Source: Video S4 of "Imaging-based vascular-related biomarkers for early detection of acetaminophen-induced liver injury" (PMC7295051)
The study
The authors examine how an overdose of acetaminophen (APAP) affects endothelial cells, using mice, cultured human endothelial cells and liver imaging.

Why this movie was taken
It belongs to a set of tube-formation assays on 2D Matrigel, with untreated cells or cells given 20 or 40 mM APAP. Green cells are GFP-expressing human endothelial colony forming cells (ECFC). Red cells are a second human endothelial culture stained with CellTracker Red CMTPX. The two are mixed before seeding. The supplement lists Video S4 as ECFC with control (untreated) HUVEC, but the main text numbers the videos in a different order, so the red cell type (HUVEC or SK-HEP-1) and the APAP dose (0, 20 or 40 mM) are not certain. Single panel, live widefield microscope, 37 °C, one image every 30 min for up to 12 h (25 frames). No clock or scale bar is visible in the frames seen.

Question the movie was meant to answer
How do the green and red cells move and arrange themselves on Matrigel over time, and do they form vessel-like structures?

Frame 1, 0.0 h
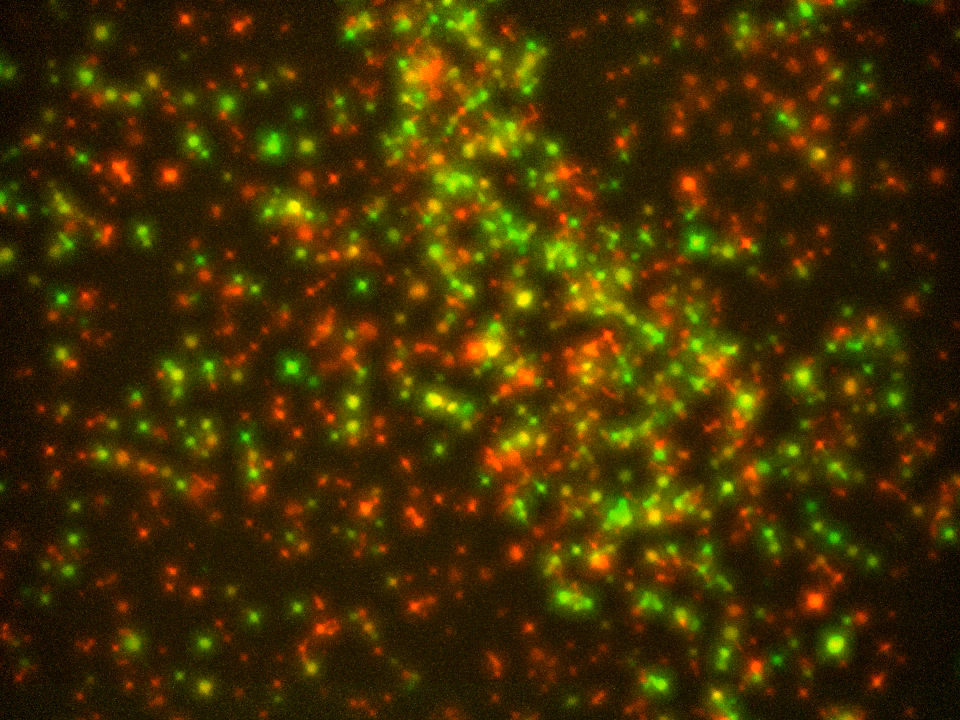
Two human cell populations have just been mixed on Matrigel, a basement-membrane gel rich in laminin and collagen IV: GFP-expressing ECFC, which are highly proliferative progenitors, and a second culture loaded with CellTracker CMTPX, either HUVEC or SK-HEP-1, a line often used as endothelial although one study found it CD31-negative and mesenchymal-like (PMC4206444). In other work on this matrix, contractile cells, endothelial ones included, drag the soft gel with them and condense within hours into cords enclosing cell-free meshes, but form only isolated clusters when seeded too sparsely (PMC6834294). Integrins and VE-cadherin probably provide the grip on gel and neighbours. The movie tests whether the two populations build such cords together and, if APAP is present, whether the drug impairs this; the dose is uncertain here.

At this point the cells are still close to their seeded state. Most are compact and rounded, as expected before spreading, and lie singly or in small clumps, with both labels intermingled rather than sorted. A few short chains of touching cells could be first contacts or chance settling. No closed mesh is evident. Cells are much denser in a broad band through the middle of the field, probably from uneven seeding, and neighbours there have less distance to bridge. Spots carrying both signals probably reflect overlapping cells or channel bleed-through, so they do not demonstrate fusion.

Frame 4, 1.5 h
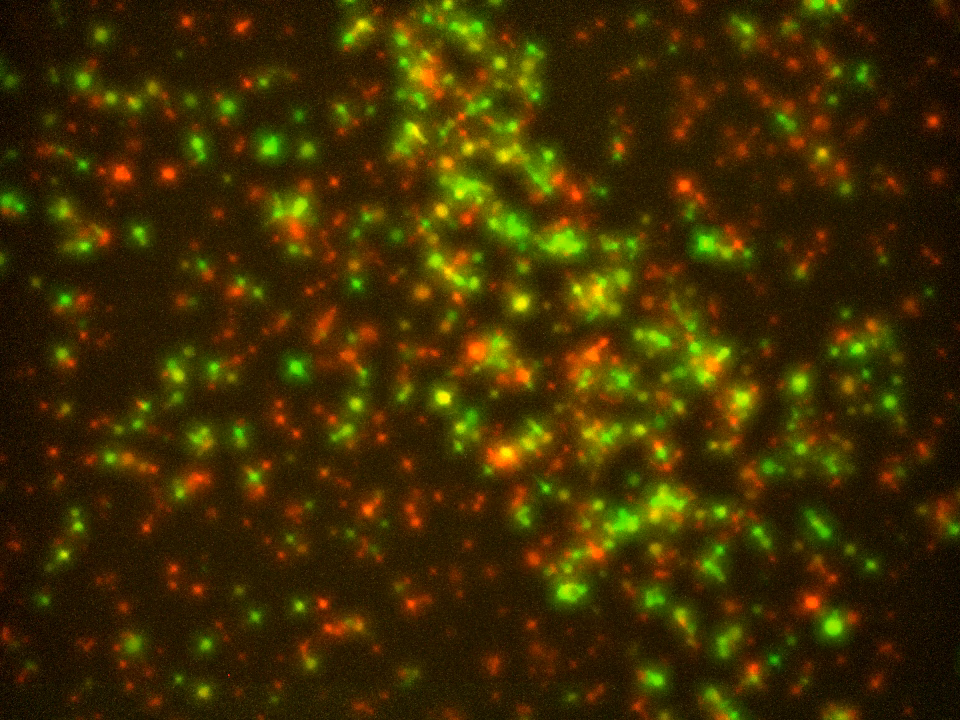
The endothelial cells in the dense band are pulling together into local clusters, the first stage of self-organisation on the gel. Loosely scattered neighbours have gathered into compact, mostly mixed groups by 1.0 h, with further tightening since, and the spaces between groups have emptied. Cells converge on nearby neighbours rather than drifting one way, so this is probably short-range traction: actomyosin pulling deforms the soft matrix and draws neighbours in, and new cell-cell adhesions then hold them. Active crawling could contribute.

The movement is slow and depends on company. Cells with many neighbours shift by about a third of a cell diameter per hour and those with few by about a fifth, with little difference between ECFC and CMTPX-labelled cells, which fits a range limit on that pull. In the sparse areas most cells of both labels stay small, rounded and nearly in place. A few GFP-positive ECFC have become spindle-shaped or put out thin processes, so at least some are spreading. The clusters are not yet joined by continuous cords, and the gaps are not closed meshes. Clumping could precede cords or reflect poor spreading; it does not by itself indicate APAP.

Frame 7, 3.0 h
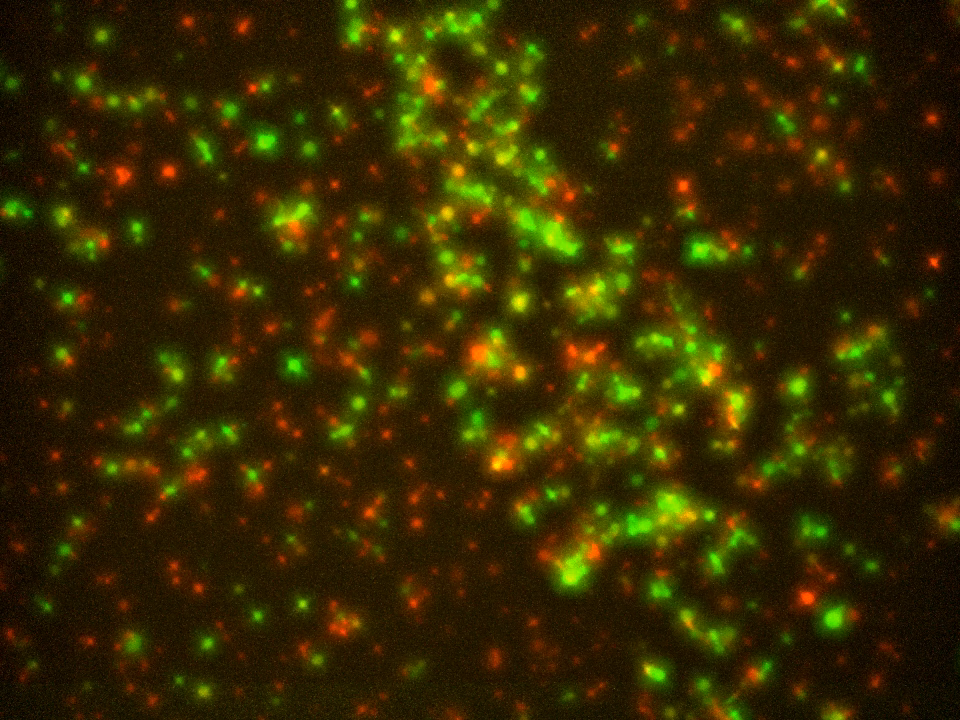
The endothelial clusters are now joining one another, moving from local clumping toward short multicellular cords. In the dense band, two neighbouring ECFC-rich clusters close the gap between them by 2.5 h and form one elongated aggregate. Below it, a clump draws up against a mixed group to make a thick oblique strand, and two smaller groups near the lower edge link into a short chain. Clusters probably bridge longer gaps than single cells because many cells pull on the gel together, while cadherin contacts keep each group intact; neither forces nor junctions are visible here.

At the top of the band, cells gather around a clearing space, a possible early mesh with an incomplete border. One bright doubly labelled spot at the left of the central space resolves by 2.5 h into a large ECFC with a small, dim CMTPX-labelled cell beside it, so it was an overlap and not a fused cell. GFP-positive ECFC dominate several of the joins, with CMTPX-labelled cells carried along or attached. Most sparse cells of both labels remain rounded and nearly stationary, so isolation or generally poor spreading explains their limited participation better than the identity of the CMTPX-labelled cells. The strands are still lumpy, without a connected network.

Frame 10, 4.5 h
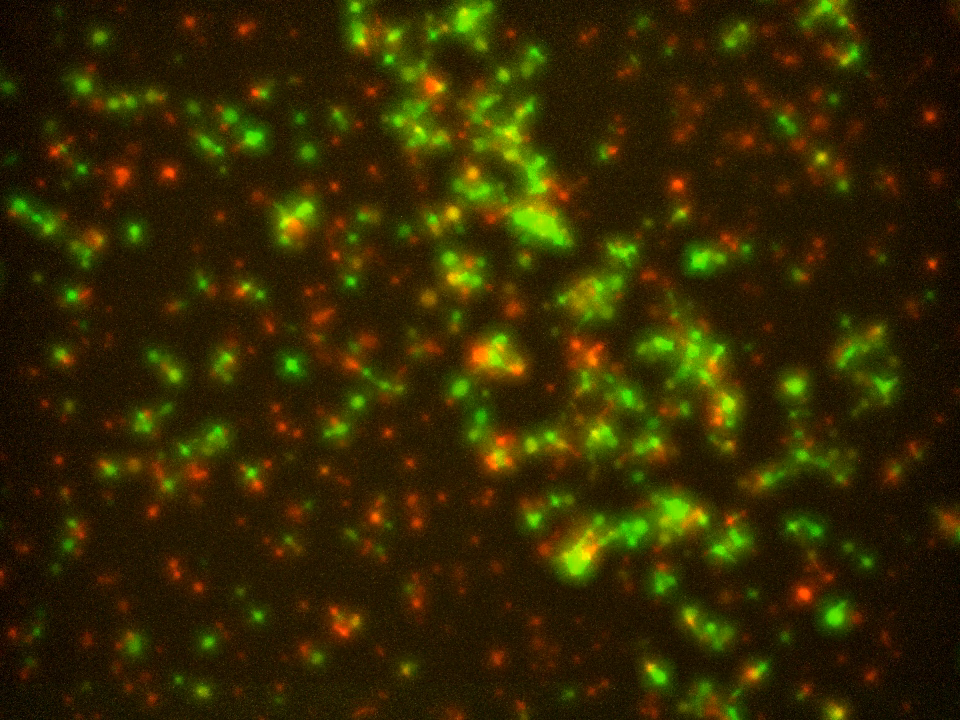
The endothelial cells are now mostly tightening connections made earlier and adding few new ones. The elongated ECFC-rich aggregate shortens into a dense mass, the mixed cluster below it draws a neighbouring round ECFC against its side while a small CMTPX-labelled cell stays at its edge, and the thick oblique strand becomes more continuous. This is what continued contraction would produce if cell-cell adhesion outweighs spreading.

Some cells do elongate: by 4.0 h ECFC near the left edge line up into a short strand, another left of the band becomes linked by a thin process to a neighbouring ECFC pair, and loose cells on the right draw into a slender branched cord. Mixed groups partly border a central empty space, but gaps remain.

The possible mesh at the top has opened instead of closing, as its upper cells retract into a clump, probably because local contraction broke weak contacts. Two isolated cells lose their GFP within a single 30 min step, one by 4.0 h and another below the band by 4.5 h, each leaving a CMTPX spot behind. Loss of cytosolic GFP accompanied lysis in astrocytes (PMC3008710), so these ECFC may have died, although detachment is possible. Most sparse cells still stay rounded.

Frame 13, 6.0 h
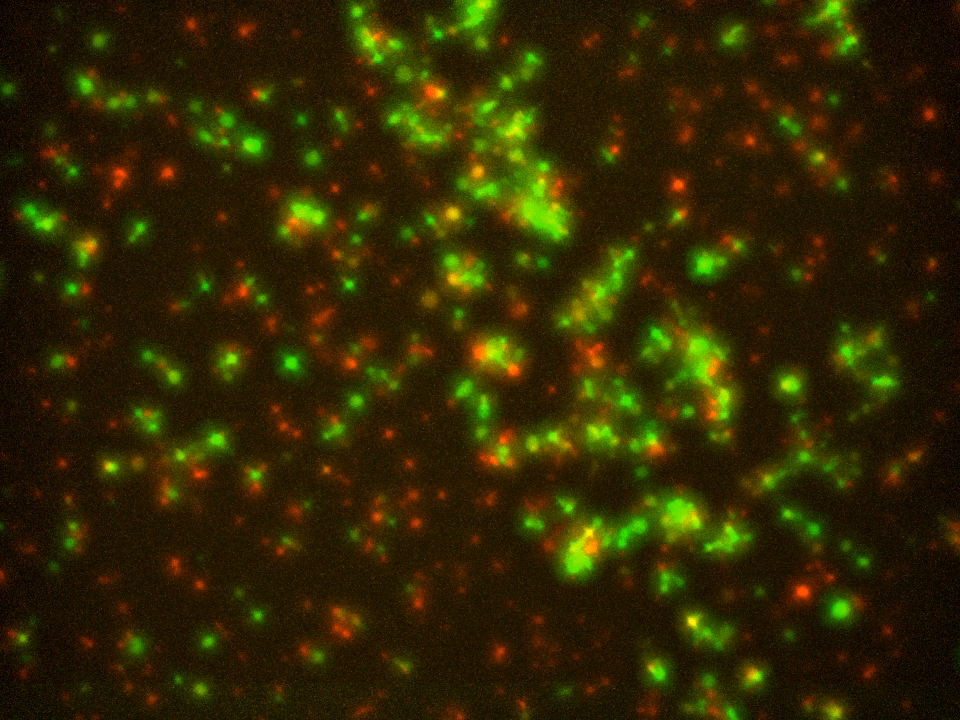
The endothelial cells are still remodelling locally: one new cord forms, while several thin extensions are pulled back into clumps. In the dense band, a mixed cluster and the small ECFC group beside it touch by 5.0 h, then align into a straight oblique cord by 6.0 h. Tension between two anchored groups would produce this lengthening, whereas contraction alone would round them up. Just above, the dense ECFC mass broadens and merges with the cells behind it by 5.5 h, and the thick lower strand draws closer to its neighbouring clump.

Elsewhere contraction wins. The ECFC strand near the left edge shortens into a compact group. Left of the band, the ECFC linked by the thin process draw together, their span falling from about 3.3 to 2.5 cell diameters, until the process is no longer distinct. Such thin links seem to act as tethers that reel partners in, probably because neither end is anchored firmly enough to hold them out as a cord. The central space keeps its mixed border but does not close. Most sparse cells of both labels remain rounded and in place, so the network is still fragmentary.

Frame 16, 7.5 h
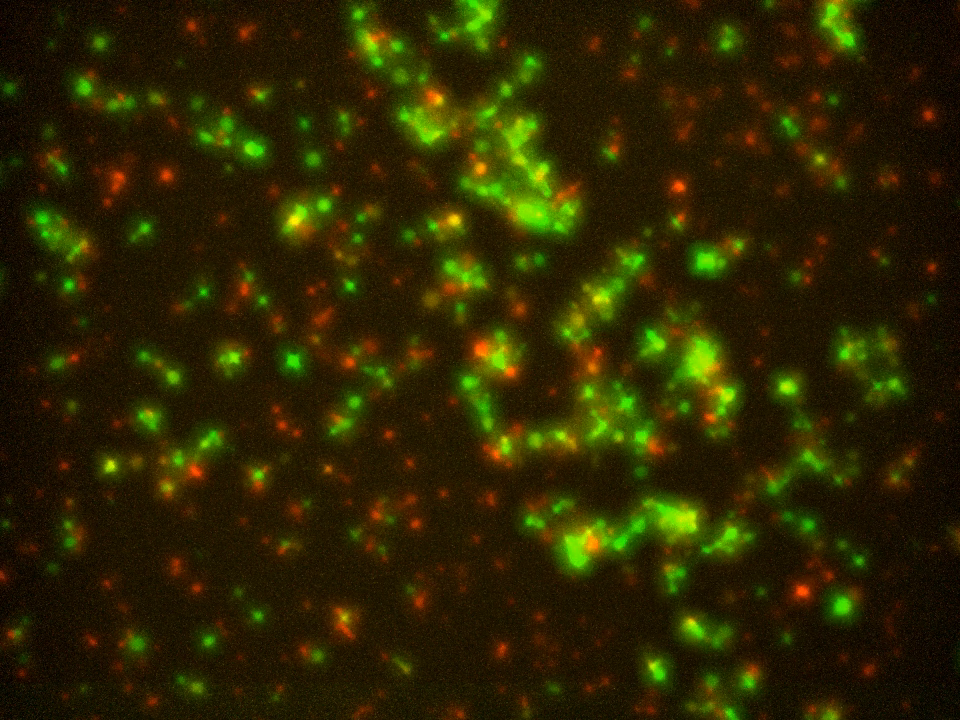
The endothelial cells are now reinforcing borders around open spaces, with more cord-like rearrangement than in the previous interval. The oblique cord in the dense band stretches by about a sixth and narrows, and its lower end extends by 7.5 h almost to a CMTPX-labelled group, which narrows into a bridge toward the mixed cells below. ECFC at the left of the central space also draw into a straighter strand, leaving that space bordered on three sides and open above. Tension between anchored clusters probably aligns these cells, although the cord thins near its upper end and could still break.

The dense ECFC mass spreads sideways into a broad base with two arms around a dimmer interior. Its cells are therefore rearranging, and contraction alone does not explain the shape. The interior holds its signal and does not clear, so the mass is probably flattening as it takes in cells, and no new mesh is opening there.

At the left edge, an ECFC group and a mixed group merge by 7.0 h into a short cord. Elsewhere, the upper arc of ECFC compacts into a clump. Most isolated cells of both labels remain rounded, so remodelling still depends on nearby partners.

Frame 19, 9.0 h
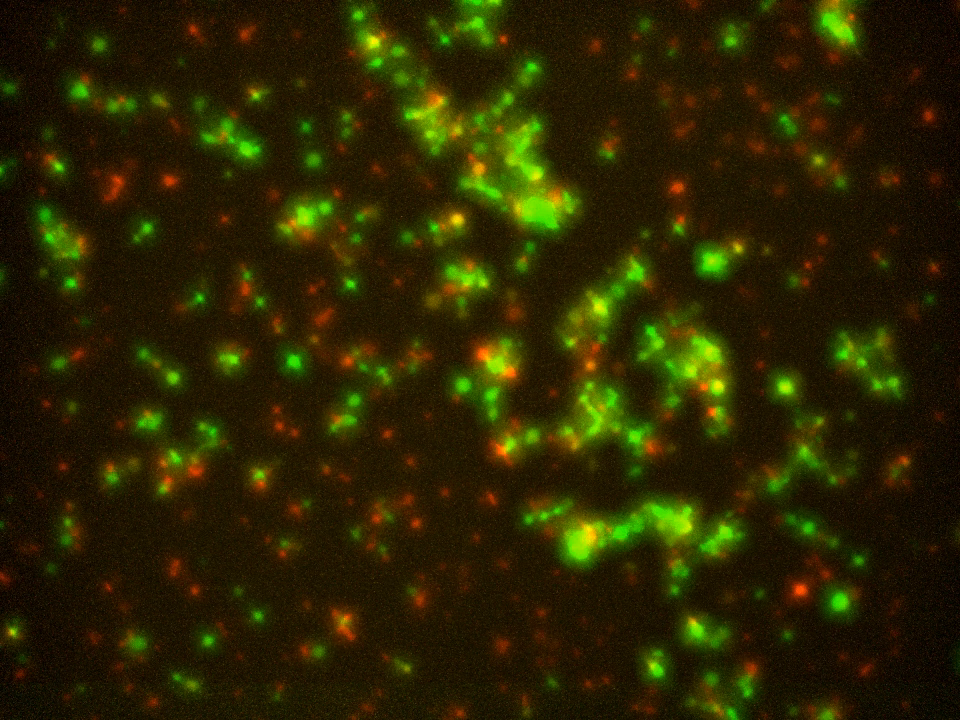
The endothelial cells are losing weak links while thicker strands hold, so contraction is again outpacing mesh closure. The three-sided border around the central space breaks at its left corner: the left ECFC strand is still straight at 8.0 h but by 8.5 h pulls up from the corner group, leaving one rounded cell beside it. The lower border starts to thin by 9.0 h as the mixed cluster at its right end compacts, but still holds. Tension probably exceeded adhesion where the border was only about one cell wide.

The oblique cord survives, including the thin upper end that looked vulnerable, and the CMTPX-labelled bridge below it persists. To its right, the bright ECFC mass spreads leftward until it meets the ECFC group there, which has stayed in place, and the gap between them fills by 9.0 h. Together they form an arch with a longer outer arm; joining by spreading favours rearrangement into a possible mesh, still open below.

Near the top, a clump narrows and elongates toward the chain above it, making a more continuous mixed cord, while its lower end nears the large ECFC-rich mass. Most isolated cells of both labels remain rounded.

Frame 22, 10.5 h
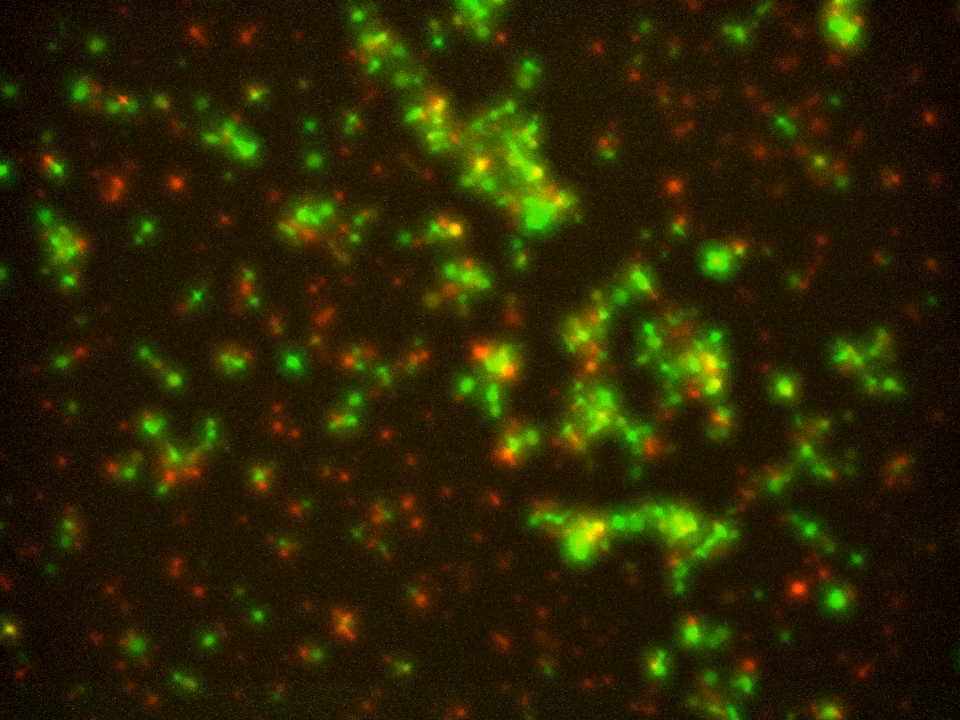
The endothelial cells are consolidating cords where clusters already lay close together, while narrow links and the possible mesh fail. Near the top, the elongated clump merges with the large ECFC-rich mass by 9.5 h, so the upper mixed cord and the mass become one continuous aggregate. The thick lower strand gains at both ends: between 9.5 and 10.0 h the short ECFC strand on its left and the mixed group on its right join it, making the longest continuous cord in that part of the band. The oblique cord's thick middle draws down onto the CMTPX-labelled bridge, giving one line of cells from cord to lower group. At the lower left, two small groups reach toward a mixed cluster and form a short branched strand, so nearby cells can still link late in the assay.

The arch does not become a mesh. Its bright core loosens into separate cells, and by 10.0 h the lower end of its outer arm is pulling away. The lower border of the central space parts by 10.0 h, and near the top an ECFC side arm loses its link to the main mass by 10.5 h. These breaks probably reflect tension across weakly attached cells. One isolated ECFC left of the band loses nearly all its GFP between 9.5 and 10.0 h, leaving a faint CMTPX spot, perhaps through lysis. Most isolated cells remain rounded.

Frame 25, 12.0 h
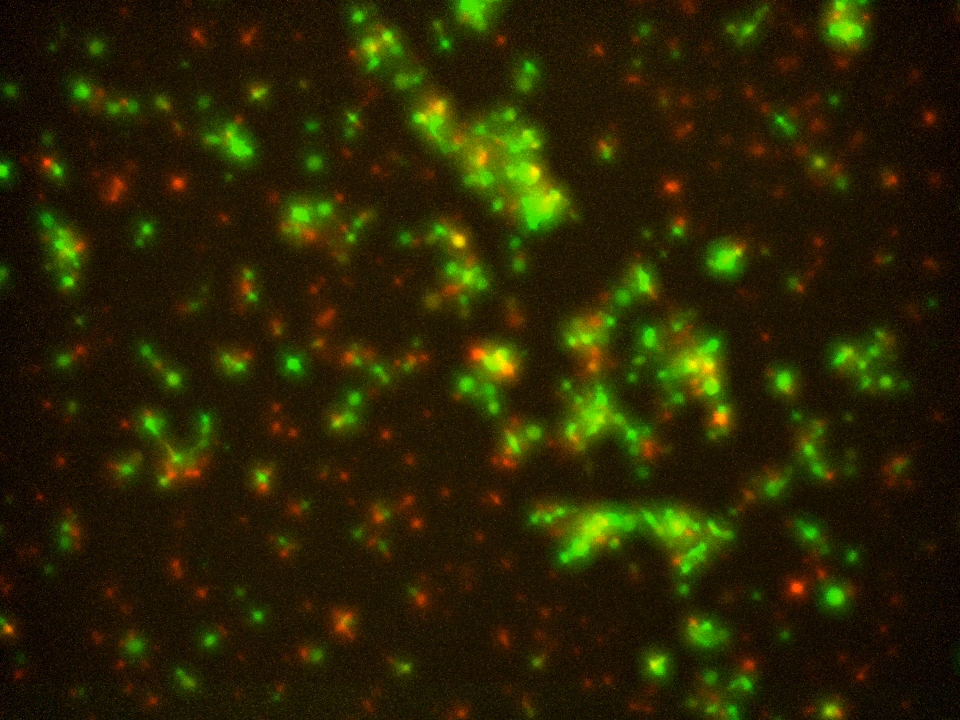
The endothelial cells end the assay by reshaping existing cords, without closing a network. In the thick lower strand, the rounded ECFC mass spreads by 11.5 h into a tapering side arm while staying joined to the main cord, so cells can still leave a compact clump and align, probably along tension in the strand. The upper mixed cord instead compacts into a smoother column. The oblique cord weakens: its thick lower half settles onto the bridge while the upper half thins to a faint link by 12.0 h. Left of it, two mixed groups join by 11.5 h into a short hooked cord, and near the lower edge two small groups round up into one clump.

A few ECFC separate from the ECFC-rich cluster and lie in the gap beside the oblique cord, without bridging it. One isolated ECFC on the left loses most of its GFP signal by 11.5 h, perhaps through lysis or detachment.

Motion has slowed to roughly half its starting pace for most cells, so the pattern is close to settled. Both populations share cords, but these remain fragments, and most isolated cells of either label never spread. Isolated CMTPX-labelled cells now shine at only about 55% of their first brightness, against about 90% for ECFC, so cords look more ECFC-rich than they are. Without a known dose, this cannot be attributed to APAP.

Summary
Endothelial cells on Matrigel probably organise by pulling on the soft gel with actomyosin, gathering neighbours and holding them through adhesions; neither forces nor junctions are labelled here. At 0 h, GFP-positive ECFC and CMTPX-labelled cells are mostly rounded, intermingled and densest in a central band. By 1.5 h, close neighbours gather into mixed clusters, and by 3 h clusters join into short, lumpy strands. From 4.5 to 7.5 h, contraction and alignment compete: thin links reel their partners in, while an oblique cord forms by 6 h and a central space becomes bordered on three sides by 7.5 h. That border breaks piecemeal between 8.5 and 10 h, and an ECFC-rich arch then fails to close. Thick strands last better: the upper cord fuses with the large ECFC-rich mass by 9.5 h, the lower strand gains cells at both ends by 10 h, and its rounded ECFC mass spreads into a tapering arm by 11.5 h. The oblique cord thins by 12 h. Motion falls to roughly half its starting pace for most cells, and four isolated ECFC abruptly lose GFP (4, 4.5, 10 and 11.5 h), possibly by lysis. At 12 h the cells form separate mixed cords and clumps, while most isolated cells of both labels remain rounded.

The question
The movie answers the question partly. Both populations move slowly, over short distances toward close neighbours, and share the same clusters and cords without clear sorting. They form vessel-like cords, best seen in the oblique cord at 6 to 9 h and the thick lower strand at 9.5 to 12 h, but no stable closed network; the best partial mesh, at 7.5 h, is lost by 10 h. Cords do not show that lumens formed. A sister movie captioned as ECFC with untreated SK-HEP-1 (Video S1) has closed meshes by 4.5 h and cells moving two to four times faster, although its starting spot count is similar; some of its cells are already arranged at its first frame. The present field, captioned as untreated HUVEC, ends much like the one captioned as HUVEC with 40 mM APAP (S6), and is less condensed than the 20 mM one (S5). This order is not a simple dose response, so labelling, seeding or attachment may differ, and no conclusion about APAP follows. Widefield overlap and bleed-through also limit assigning single cells.

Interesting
1. Joining follows local density: cells in the band assemble, while sparse cells mostly stay put. In other work, cultures seeded below a threshold density on Matrigel form isolated clusters instead of a network (PMC6834294). I am fairly sure of the pattern, less of the cause, because the total spot count here is close to that of the movie that networks. Seeding graded densities and tracking beads in the gel would test it.

2. Isolated cells stay round whichever label they carry, so failure to spread is not peculiar to the CMTPX-labelled population. ECFC are only modestly over-represented in large aggregates (about 47% of their spots against 34% of CMTPX-labelled spots at 12 h; 45% and 39% at 0 h), and fading CMTPX exaggerates their share by eye. Poor attachment, a drug effect or low density could hold both back. Confidence is moderate for the pattern and low for the cause. Single-population cultures, swapped labels and a viability dye would separate these.

3. Several borders about one cell wide break, whereas thick strands persist and one compact mass later realigns (10.5 to 12 h). Contraction may exceed adhesion in thin links, and clumping may be reversible. I am moderately sure of the pattern, but the realignment is one example. Mild ROCK inhibition should preserve thin links if tension breaks them; VE-cadherin imaging or blocking would test the role of adhesion.

